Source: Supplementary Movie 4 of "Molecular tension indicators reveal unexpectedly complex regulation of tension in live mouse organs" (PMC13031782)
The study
The authors build tension sensors that do not rely on FRET. A circularly permuted EGFP carrying an elastic spider-silk linker is inserted into αActinin or αCatenin, and mCherry is fused to the C-terminus. They test these indicators in cultured cells and in knock-in mice.

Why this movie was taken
It is part of the live-cell imaging of the αCatenin indicator, in which the sensor replaces the M region of αCatenin. It shows the cell margin of an NIH3T3 mouse fibroblast expressing the indicator; a separate movie covers a cell protrusion. No drug treatment is stated. Single panel, merged image: green is the tension sensor, designed to dim as tension on αCatenin rises; red is mCherry, which reports the amount of indicator and is not designed to change with tension. By design, a more yellow-green tone means lower tension and a more orange-red tone means higher tension. Super-resolution (SRRF-Stream) spinning-disk imaging, 1 frame per min, played at 8 frames per s. No clock is printed. Scale bar 5 µm.

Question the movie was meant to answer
How do the shape and position of the cell margin, and the tension on αCatenin along it, behave over time?

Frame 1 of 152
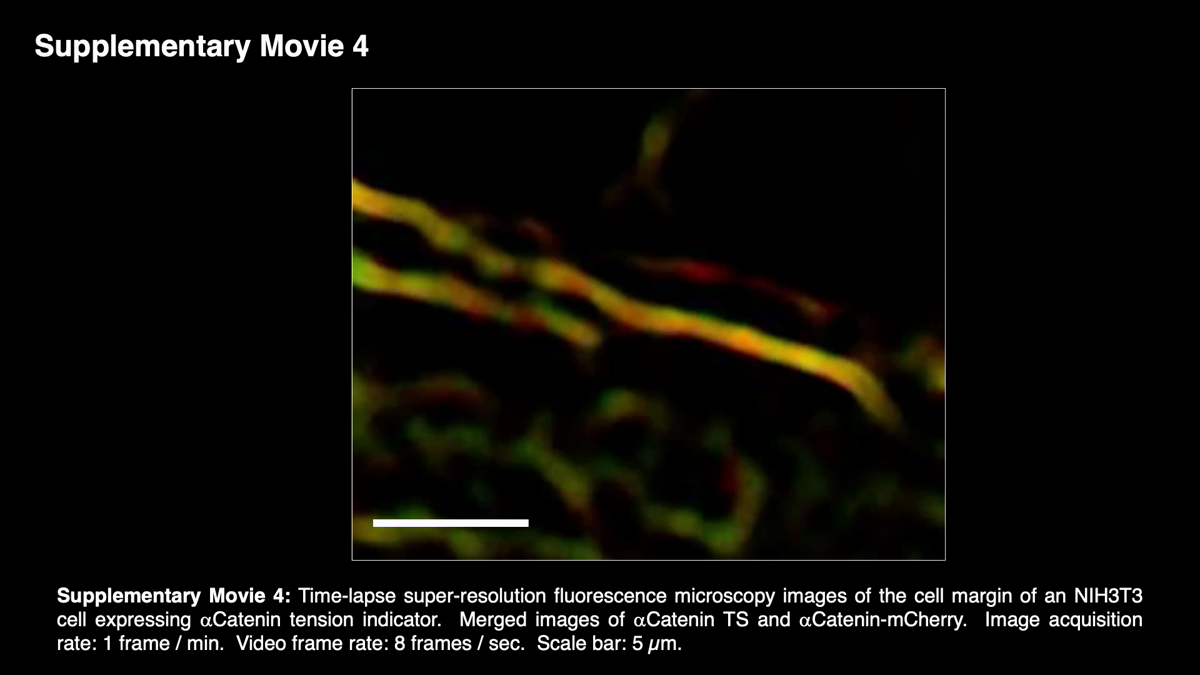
ΑCatenin couples the cell margin to the actin cytoskeleton: it binds cadherin–β-catenin complexes at adhesions, and its tail binds F-actin, so myosin pulling on actin loads the molecule. In the native protein, force opens the M region and exposes a vinculin-binding site. Here the sensor occupies that place, so the indicator should report stretch but probably cannot recruit vinculin in the normal way. The sensor dims under load while mCherry counts molecules, so their balance, rather than brightness alone, is the tension readout. The movie asks whether that balance shifts as this fibroblast's edge moves or bends.

At the start, the cell concentrates αCatenin into a long, smooth cord along its margin, with a second, shorter cord running parallel about 2 µm away, probably on the cell side. Their straight, gently curved course suggests contractile actin bundles, though actin is unlabelled and a contact with a neighbour is possible. Tension looks patchy: intermediate to low sensor-to-mCherry balance alternates along the main cord, while a thin strand just outside it is mCherry-dominated, consistent with higher load, although its weak signal makes the ratio less certain. The presumed interior holds a dimmer αCatenin meshwork, mostly sensor-rich and so probably under low tension.

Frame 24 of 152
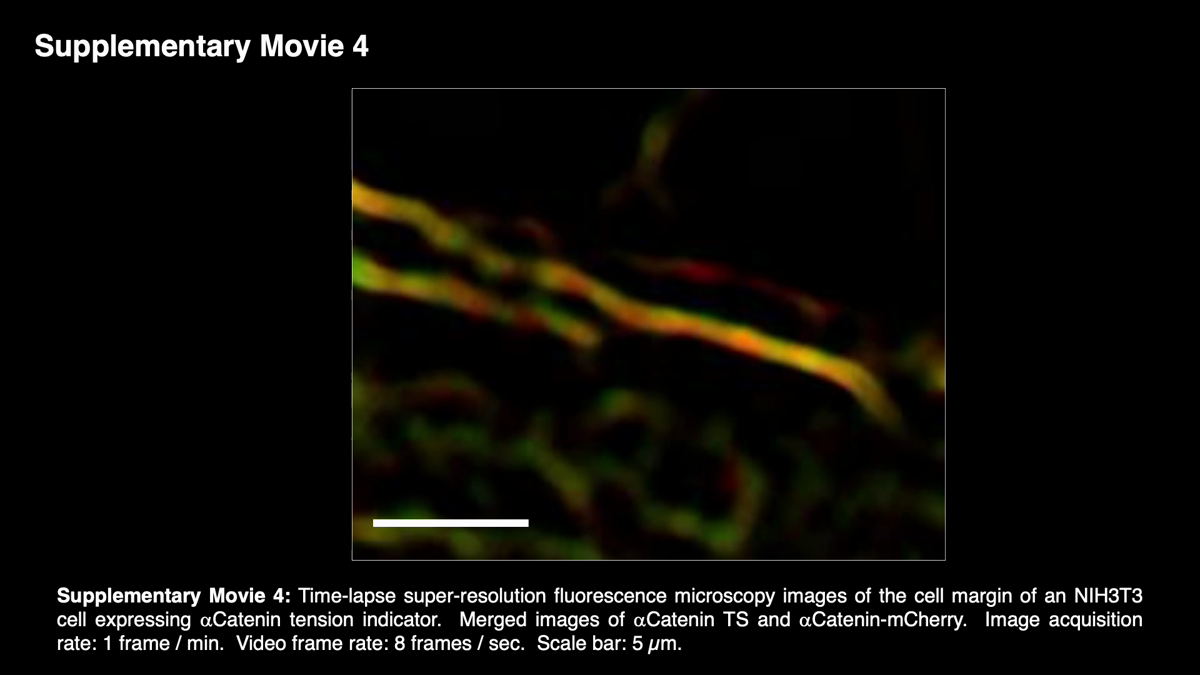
The fibroblast shows no visible change over this interval. Both αCatenin cords keep their course and spacing, the inner cord still ends at the same place, and the sensor-to-mCherry balance keeps the same patches, including the mCherry-dominated outer strand.

This is probably not evidence of a stable margin. Even the faint interior meshwork repeats in fine detail, whereas a living cell's actin-linked αCatenin would be expected to shift at least slightly over some 20 minutes, and independently reconstructed super-resolution images would also differ. The movie is more likely holding one acquired image here, so the elapsed biological time is uncertain. For the same reason, the persistence of the patches does not yet show that the tension differences along the cords are sustained; that needs frames in which the cell itself has visibly moved on.

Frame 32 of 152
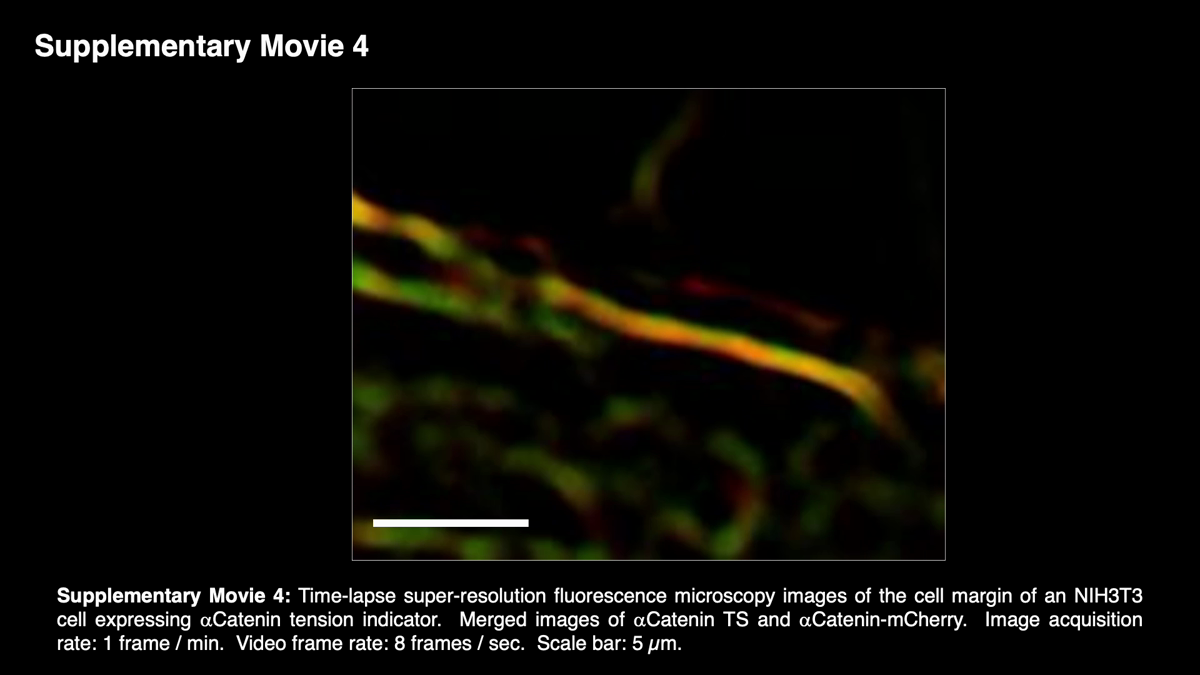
The fibroblast's margin is now pulling inward and remodelling. The main cord shifts roughly 0.3–0.5 µm toward the presumed interior, and the mCherry-dominated strand outside it slightly more, about 0.5 µm. The brighter interior strands also shift the same way, by about 0.2–0.3 µm, so around half of this could be whole-cell movement or stage drift; the margin's own retraction is nearer 0.1–0.25 µm. The kinked stretch of the main cord also straightens, as expected of a contractile bundle taking up slack, although myosin was not imaged.

The inner cord changes most. It loses its compact end, dims and frays, and its remaining αCatenin becomes sensor-rich. That suggests falling tension as the bundle disassembles or detaches, though the ratio is less certain where signal is weak. The main cord beyond the kink stays bright and at an intermediate-to-high tension balance; whether it takes over the inner cord's load is a guess.

Images repeat and then jump, supporting the earlier suspicion of held frames, so this is probably only about two minutes of cell time.

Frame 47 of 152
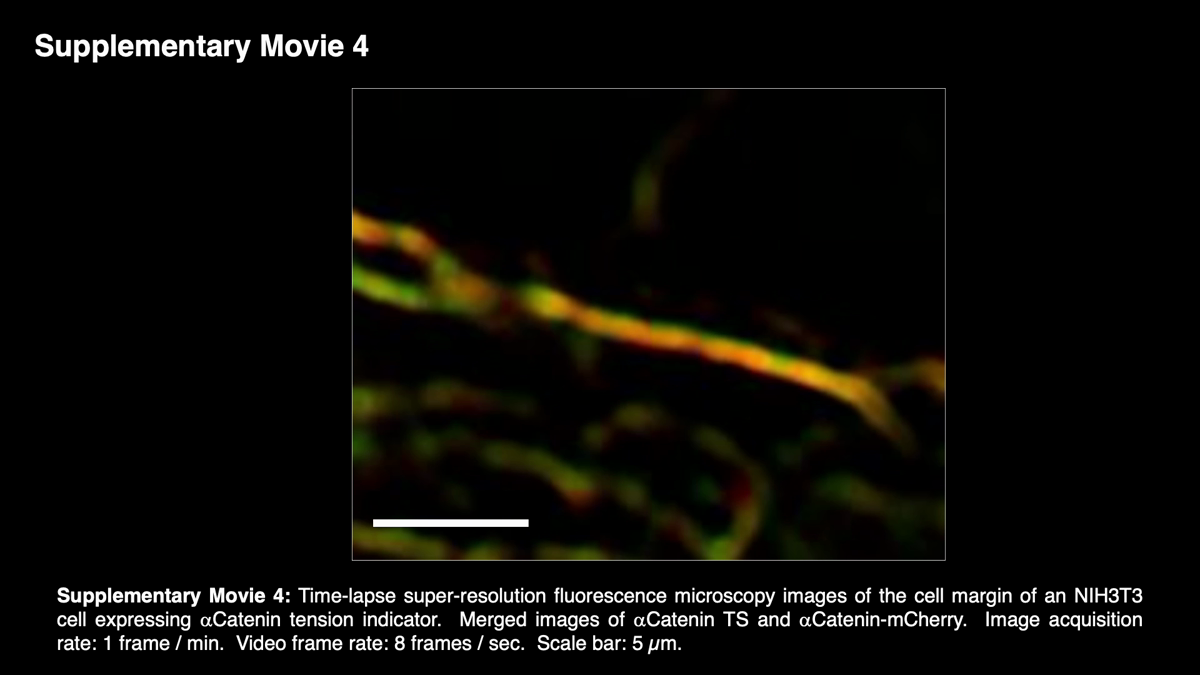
The fibroblast is gathering its two αCatenin cords into one branched bundle as the margin keeps moving inward. Over about four acquisitions the branched side moves about 0.4 µm, and the weak segment just before the kink swings 0.6 µm or more onto the inner cord; the whole stretch beyond the kink moves only 0.2–0.3 µm. The interior strands move less than 0.2 µm, so most of this is the margin's own movement. The two cords now meet in a Y, and the inner cord's frayed extension has shrunk to a short spur. This revises my earlier reading: the inner cord is not simply disassembling, but partly joining the main cord, probably through actin crosslinking or myosin-driven zippering.

Along the main cord beyond the kink, any change in balance is no larger than the scatter between successive images, so a rise in tension as it straightens is not shown. The two limbs of the Y are drawing apart instead: the inner branch becomes more sensor-rich beside a mCherry-dominated outer limb, which argues against uniform sensor bleaching as the sole cause. The outer strand slides a further 0.3 µm inward as its mCherry fades to near background, so it is losing αCatenin or leaving focus; this says little about its tension.

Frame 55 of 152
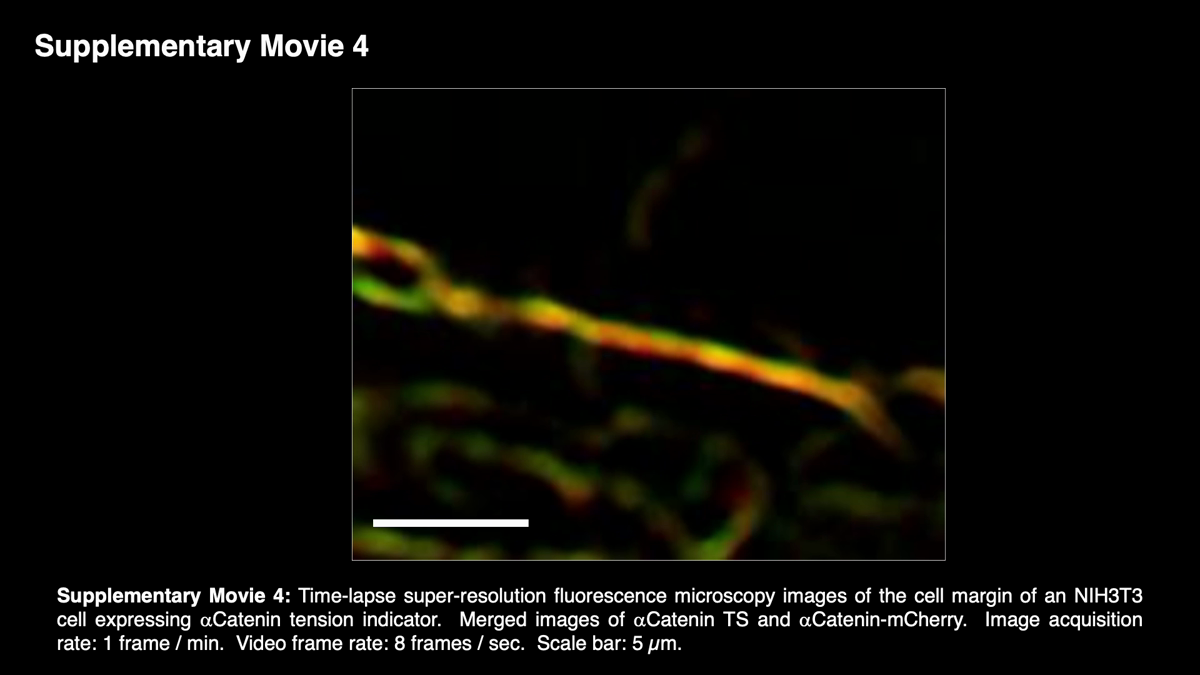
The fibroblast keeps drawing its margin inward, and the two αCatenin branches continue to close up. The main cord moves about 0.4 µm on the branched side and 0.2–0.3 µm along its middle and far stretch, while the brightest interior strands barely move. The edge is therefore retracting along its whole length, only unevenly.

αCatenin gathers at the Y junction, where a diffuse patch becomes a compact node. The weak stretch between node and main cord narrows and then regains continuous signal, giving a straighter line through the former kink. This fits actin filaments being crosslinked and aligned under contraction, though actin and myosin were not imaged.

Tension remains uneven: the inner branch is still sensor-rich, while the main cord alternates between intermediate and mCherry-dominated patches, with no clear overall rise. The cord's mCherry-heavy inner edge comes from a small, constant offset between the two channels, present since the first image, so I would not read it as a tension gradient across the bundle.

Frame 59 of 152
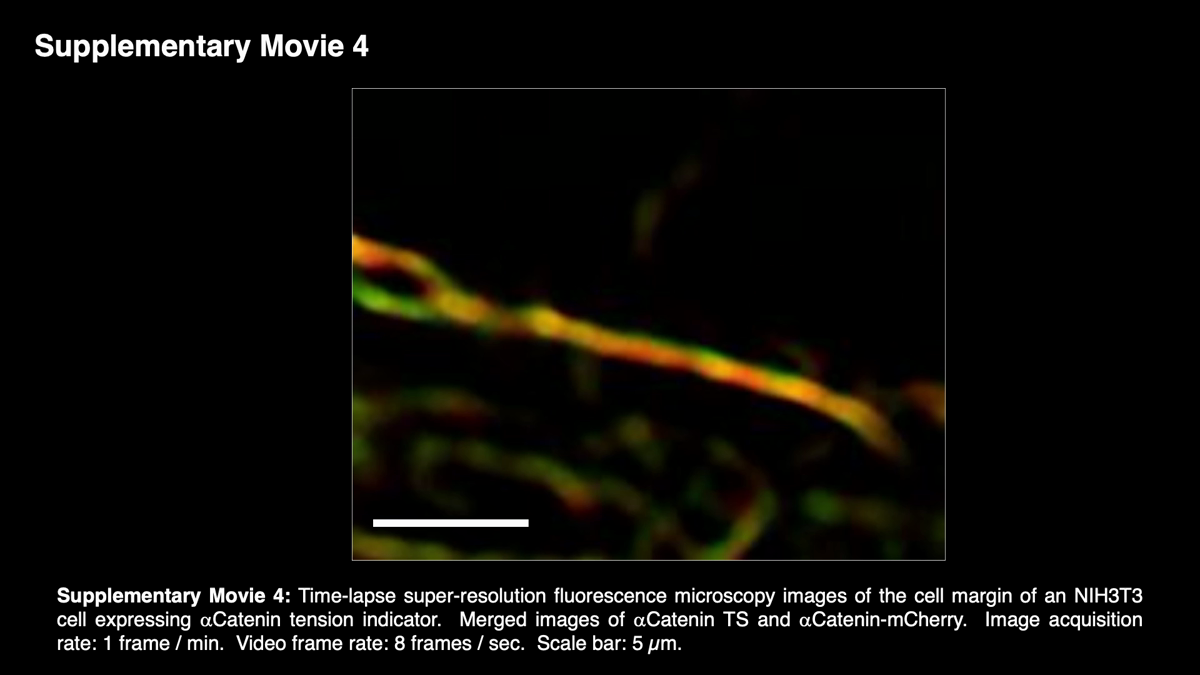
The fibroblast's whole field shifts inward together in one acquisition step, and the margin slightly more than the rest. The main αCatenin cord moves about 0.3–0.35 µm along most of its length, but the interior strands and the rod outside the cord also move 0.2–0.3 µm the same way. Most of the step is therefore shared, by whole-cell movement or stage drift, and the margin's own retraction is only about 0.1 µm. I would not take 0.3 µm/min as its speed.

The inner branch moves a little less than the main cord, so the fork narrows further. The Y node lengthens along the cord's axis, consistent with αCatenin-bearing actin being drawn into line, probably by myosin pulling and crosslinking.

Along the middle of the cord, mCherry-dominated patches become somewhat more prominent, hinting at locally higher load, but sensor-rich spots persist between them. The inner branch becomes more sensor-rich still while the outer limb beside it shifts toward mCherry, so the two limbs diverge. The sensor-rich outer edge and mCherry-rich inner edge of the cord are the same constant channel offset as before. A short αCatenin hook now stands out just outside the cord, where the end of the outer strand lay, and is probably its remnant.

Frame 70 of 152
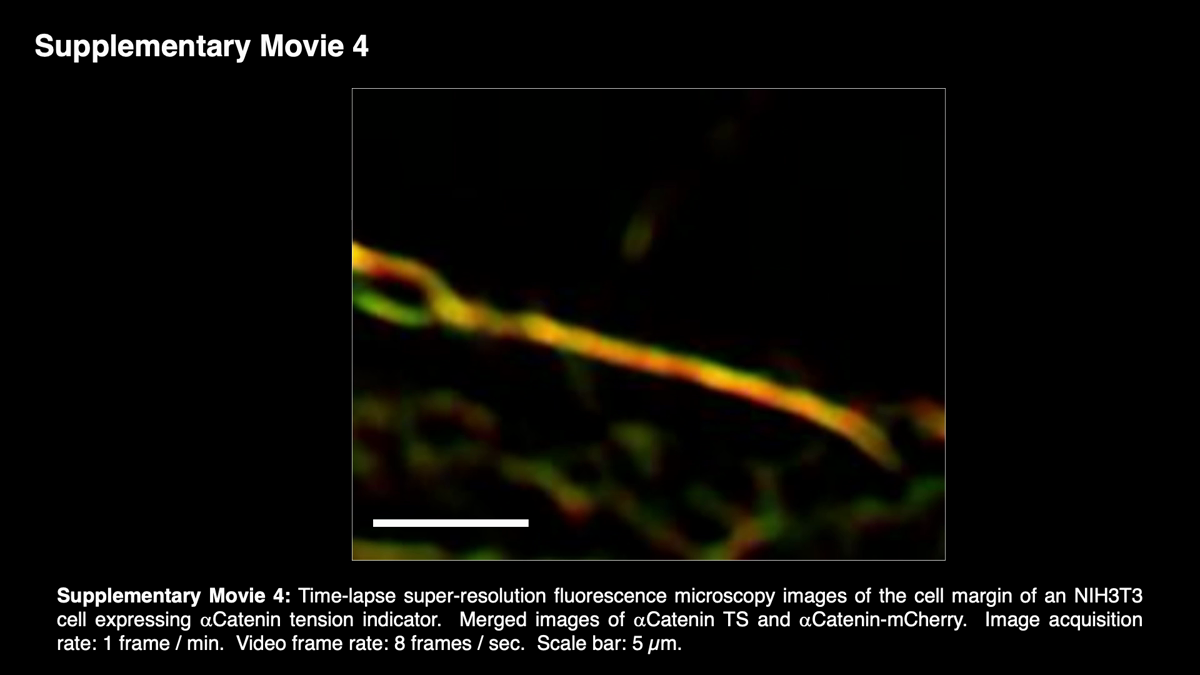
The fibroblast's margin now moves inward mostly together with its surroundings: the main αCatenin cord shifts about 0.2–0.3 µm over three acquisitions, roughly 0.1 µm/min, while the bright interior spot, the deeper strands and the rod outside shift 0.15–0.25 µm. Apart from the bent far end, which moves 0.3–0.4 µm and straightens, the margin retracts very little relative to the cell interior. Movement of the whole cell, or stage drift, explains most of the rest, so a force balance cannot be inferred.

The inner branch stays sensor-rich, and its link to the Y node thins, leaving it nearly blunt-ended. The zippering I proposed has therefore stalled or partly reversed here. The interior meshwork remodels, with its looped strands breaking up and reconnecting, as expected of dynamic actin.

The whole cord passes through its most mCherry-dominated balance about one acquisition into the interval, then eases back and becomes more even. The rise in load hinted at earlier was thus brief; the interior dips slightly at the same time, so part of it may come from exposure or reconstruction. The hook outside the cord has nearly faded, so its αCatenin has been lost, drawn in or left focus.

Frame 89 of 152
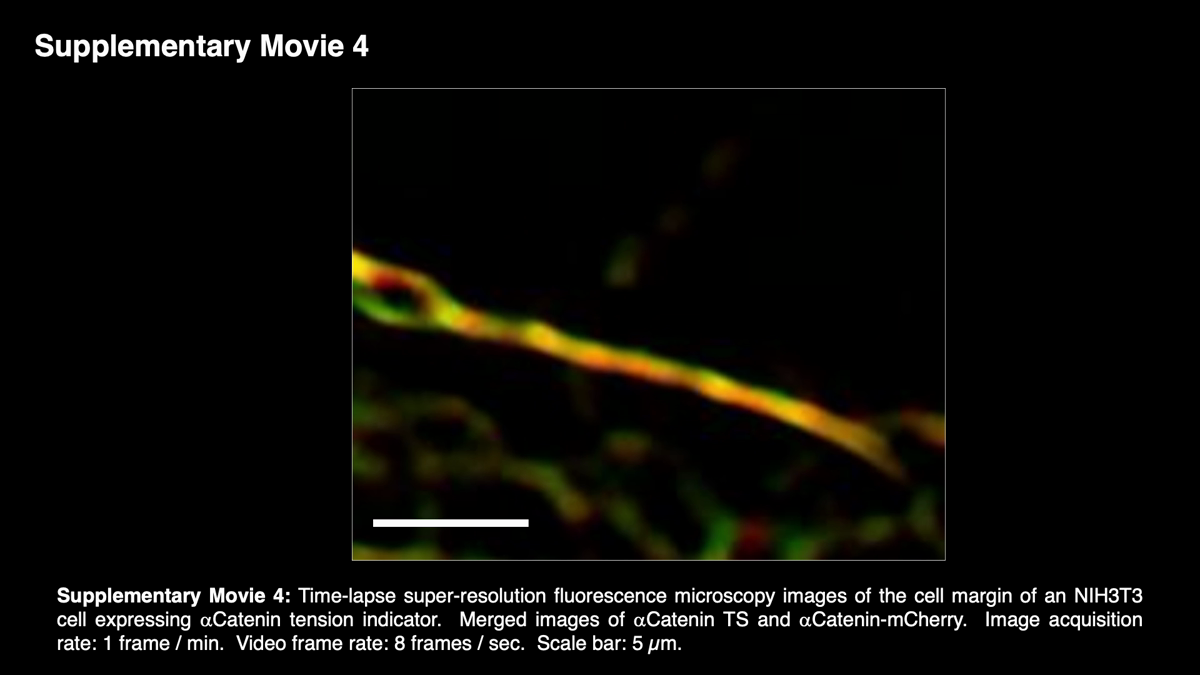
The fibroblast's margin now creeps inward slowly. The main αCatenin cord moves another 0.2–0.3 µm over about five acquisitions, roughly 0.05 µm/min, or half the previous rate, while the interior meshwork keeps rearranging. The bright interior spot behind the cord moves inward just as far, and the deeper strands only about 0.1 µm, so the outer zone of the cell shifts as a band, not the cord alone. The inner branch reconnects with the Y node and narrows the gap to a closed loop, so the zippering I called stalled has resumed, probably through actin crosslinking or contraction.

Outside the cord, a faint αCatenin-bearing rod, which had kept about 3 µm ahead of it, slides steadily toward it by about 0.9 µm, several times faster than the cord, and its tail breaks into beads. It could be a retraction fibre or actin-linked αCatenin carried inward in a thin lamella; if the latter, the cord would be a bundle set behind the true edge.

Tension stays patchy without a trend along the cord: a sensor-rich segment midway persists, while its mCherry-dominated neighbours strengthen and fade between acquisitions. Slower retraction therefore brings no clear, sustained change in αCatenin load there.

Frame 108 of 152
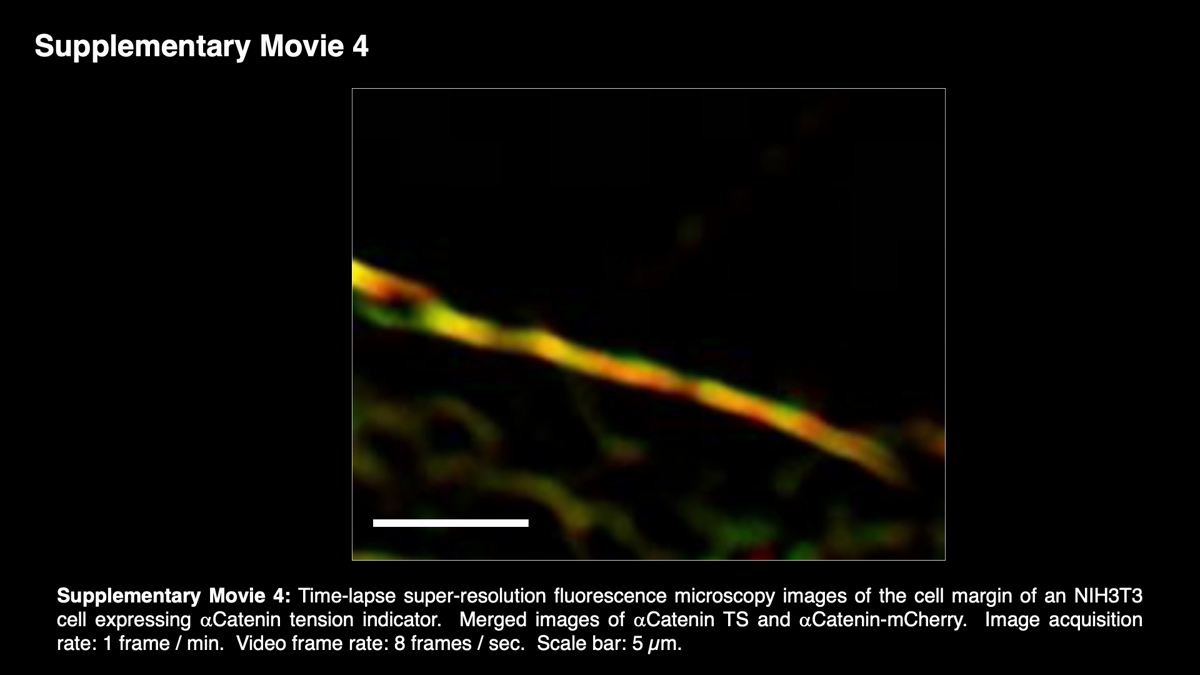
The fibroblast draws its margin in a little further and then pauses. The main αCatenin cord moves another 0.2–0.3 µm, all of it in the first three acquisitions, and then stays within a few hundredths of a micrometre for the last two. On the branched side the cord moves about 0.3 µm while the inner branch shifts only about 0.1 µm and dims, so the fork narrows mainly from the outer side.

A faint interior stub becomes a thin strand linking the middle of the cord to the meshwork. It could be an actin connection carrying load inward, but its signal is too weak to read tension.

Outside the cord, the rod's inner end advances about 0.5 µm, slows and fades out. The brightest bead behind it travels about 2.3 µm inward along the same line in five acquisitions, roughly 0.45 µm/min, many times faster than the cord and still moving while the cord pauses. αCatenin is thus being carried inward independently of the cord, by actin flow in a thin lamella or along a retraction fibre.

Next to the Y node, αCatenin becomes more sensor-rich and mostly stays so, suggesting modest local unloading as filaments merge there. Elsewhere along the cord, mCherry-dominated patches come and go, so tension shows no clear trend.

